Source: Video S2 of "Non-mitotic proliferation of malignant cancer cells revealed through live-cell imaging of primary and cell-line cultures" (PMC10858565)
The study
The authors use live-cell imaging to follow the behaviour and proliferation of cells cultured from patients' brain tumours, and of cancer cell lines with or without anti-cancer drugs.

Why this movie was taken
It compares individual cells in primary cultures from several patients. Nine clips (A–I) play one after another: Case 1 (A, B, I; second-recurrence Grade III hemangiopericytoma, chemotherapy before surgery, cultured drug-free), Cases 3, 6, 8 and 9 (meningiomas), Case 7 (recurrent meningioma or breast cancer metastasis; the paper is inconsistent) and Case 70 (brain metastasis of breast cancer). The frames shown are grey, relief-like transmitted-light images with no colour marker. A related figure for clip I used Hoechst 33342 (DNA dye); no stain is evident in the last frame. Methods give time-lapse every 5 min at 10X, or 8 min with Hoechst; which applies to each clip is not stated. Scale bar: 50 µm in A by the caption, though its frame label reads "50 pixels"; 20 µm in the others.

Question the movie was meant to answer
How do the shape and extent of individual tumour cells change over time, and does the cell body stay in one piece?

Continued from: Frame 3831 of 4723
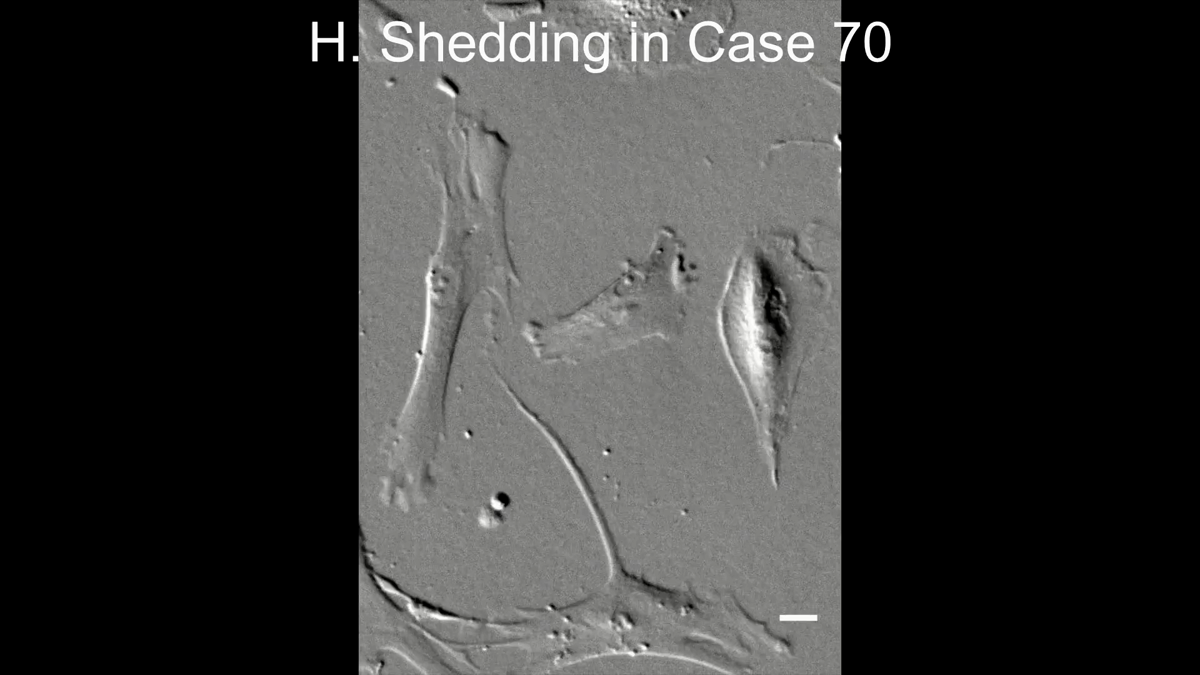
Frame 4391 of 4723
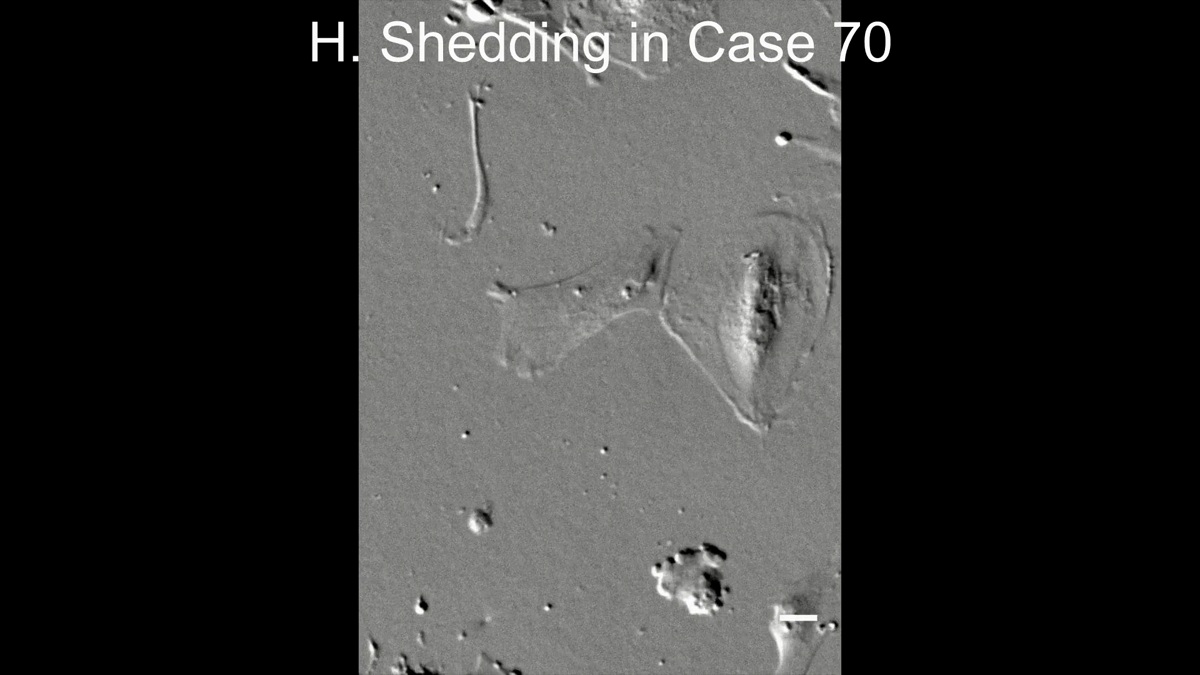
The lower cell, which owns the curved process, pulls in and rounds up early, and that process is cut off. It straightens and its contents run outward as its base thins to a thread and parts. The freed cytoplasm gathers into a dense bead on the flank of the flat, ragged-ended cell, briefly with a strand to the granular sheet. The bead then moves with the flat cell, so a neighbour has taken hold of a shed piece, by adhesion or uptake.

The flat cell draws its lower half into a thin, taut process reaching a cell below, which lets go and retracts. As it migrates up and out of view, a kinked rod at the bead's place on its rear stretches and is left behind. It ends as a slender spindle roughly 80 µm long with small splayed feet, probably adhesions that outlasted front traction. Whether it is the neighbour's returned cytoplasm, the flat cell's own tail or both is unclear.

The granular sheet reshapes its margin while its oval, probable nucleus stays visible on and off, so it is probably a whole flat cell. The thick spindle cell's lamella repeatedly touches and leaves it; those contacts were not lasting fusion.

The rounded cell stays compact, then blebs and opens into spreading masses that draw apart; division or fragmentation is possible.

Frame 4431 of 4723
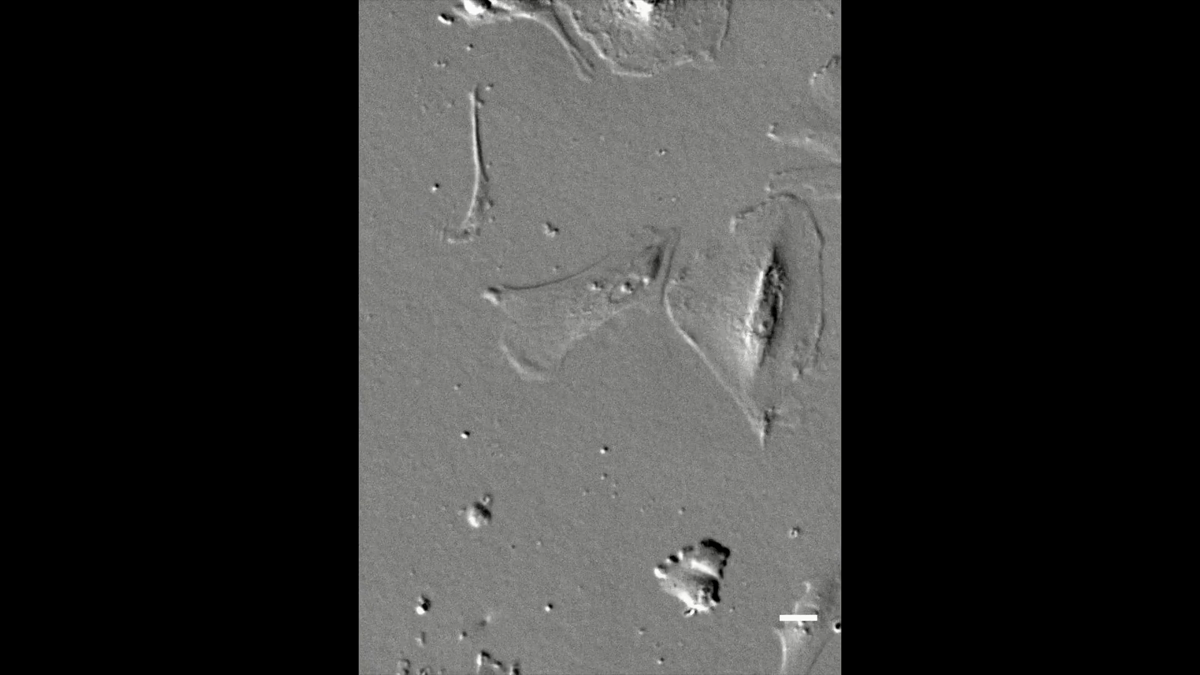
The shed spindle stays separate and stable while the intact cells beside it keep cycling their edges. The thick spindle cell's lamella draws away from the granular sheet early, opening a clear gap. It then advances with a scalloped, ruffled front and meets the sheet again, while its sharp lower tip hardly moves. Renewed actin growth over lasting adhesions probably drives this. A boundary persists at the meeting point, so the contact I left unresolved also proves temporary, and fusion looks less likely. The cell's oval nuclear region becomes clearer as its body flattens.

The sheet keeps remodelling its lower margin. Its own oval outline, with a round nucleolus-like spot inside, now shows more plainly, which strengthens the case for a thin whole cell and against a shed cytoplasmic fragment. The spindle on the substrate keeps its length and splayed ends, so its adhesions still hold.

The blebbed mass below continues blebbing, then some margins become broader folds; early spreading or a dying cell both fit. The title has gone, but this is still the Case 70 field.

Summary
These tumour cells move by pushing out lamellae, probably through actin growth, while adhesions anchor long processes under contractile tension. A process whose tip releases is retracted; one whose tip holds drains, thins, beads and may part. Real time per frame is uncertain, so times are frame numbers. In Case 1 clip A, a migrating cell lost part of its tail (701–1261), then a thicker side spindle and a small twig tip (1261–1551). In clip B a process tip was shed and apparently picked up by a neighbour (1889–1921), while other extensions were retracted. The Case 3 cell gave up its bridges, leaving an ambiguous stump (2321–2591). In Case 6 a branch parted and the attached rod sprang straight, and a second process was cut off and joined a neighbour (2761–2911). A Case 7 process snapped but its clump stayed tethered (3169–3201). Case 8 left two small pieces (3537–3571) and Case 9 a dense spindle (3641–3821). In Case 70 a rounding cell lost its process to a neighbour, and a slender spindle was later left behind (3945–4431). Clip I shows fluorescence, presumably the Hoechst DNA dye: the bright nucleus stays with the advancing body, while a distal piece is dragged after it, then snaps back and rounds up (4657–4721).

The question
The movie answers this partly. Shape and extent change continually: cells fan out, narrow, stretch, compact and retract, and the body moves along its own processes. The cytoplasm does not always stay in one piece. Separation is clearest in Case 1 clip A (701–1551), Case 6 (2761–2911), Case 70 (3961–3977) and clip I, where recoil between 4681 and 4697 reports loss of tension. It is brief but visible in clip B (1889–1913), and likely in Case 9 and Case 8, where a fine tether remains possible. Cases 3 and 7 do not establish a free fragment. Shedding is neither universal nor the only outcome, and many processes were reclaimed. The clip I piece is itself bright, but the display is saturated and cytoplasmic dye or autofluorescence could contribute, so it does not prove that DNA was shed. Membrane sealing stays unproven, and these selected clips give no frequency.

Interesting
First, neighbours repeatedly end up with shed cytoplasm: in clip B (1905–1921), Case 6 (2801–2873), Case 9 (3737–3825) and Case 70 (3977–4105). Loss by one cell may often be transfer to another. I am fairly sure of the contact and of the pieces moving with the neighbour, but not of uptake. Mixing cells with two membrane labels, plus CD68 staining for macrophages, would separate sticking, fusion and engulfment.

Second, shed pieces may be carried and dropped. A Case 9 piece went out and back with a rounded cell, and the Case 70 spindle was left where a captured bead had been. My confidence is moderate for Case 9 and low for Case 70, because the flat cell's own tail could account for it. A label restricted to the donor cell would test this.

Third, apparent fragments can remain tethered: a Case 6 clump beyond a wispy strand was drawn back in (2741–2761), and the clip I piece was still being pulled after its thread had become nearly invisible. Some shedding may be reversible or overcounted. I am fairly sure of both recoveries of motion, less sure of the tether itself. Membrane-labelled high-resolution imaging, and photobleaching across the neck, would show continuity.

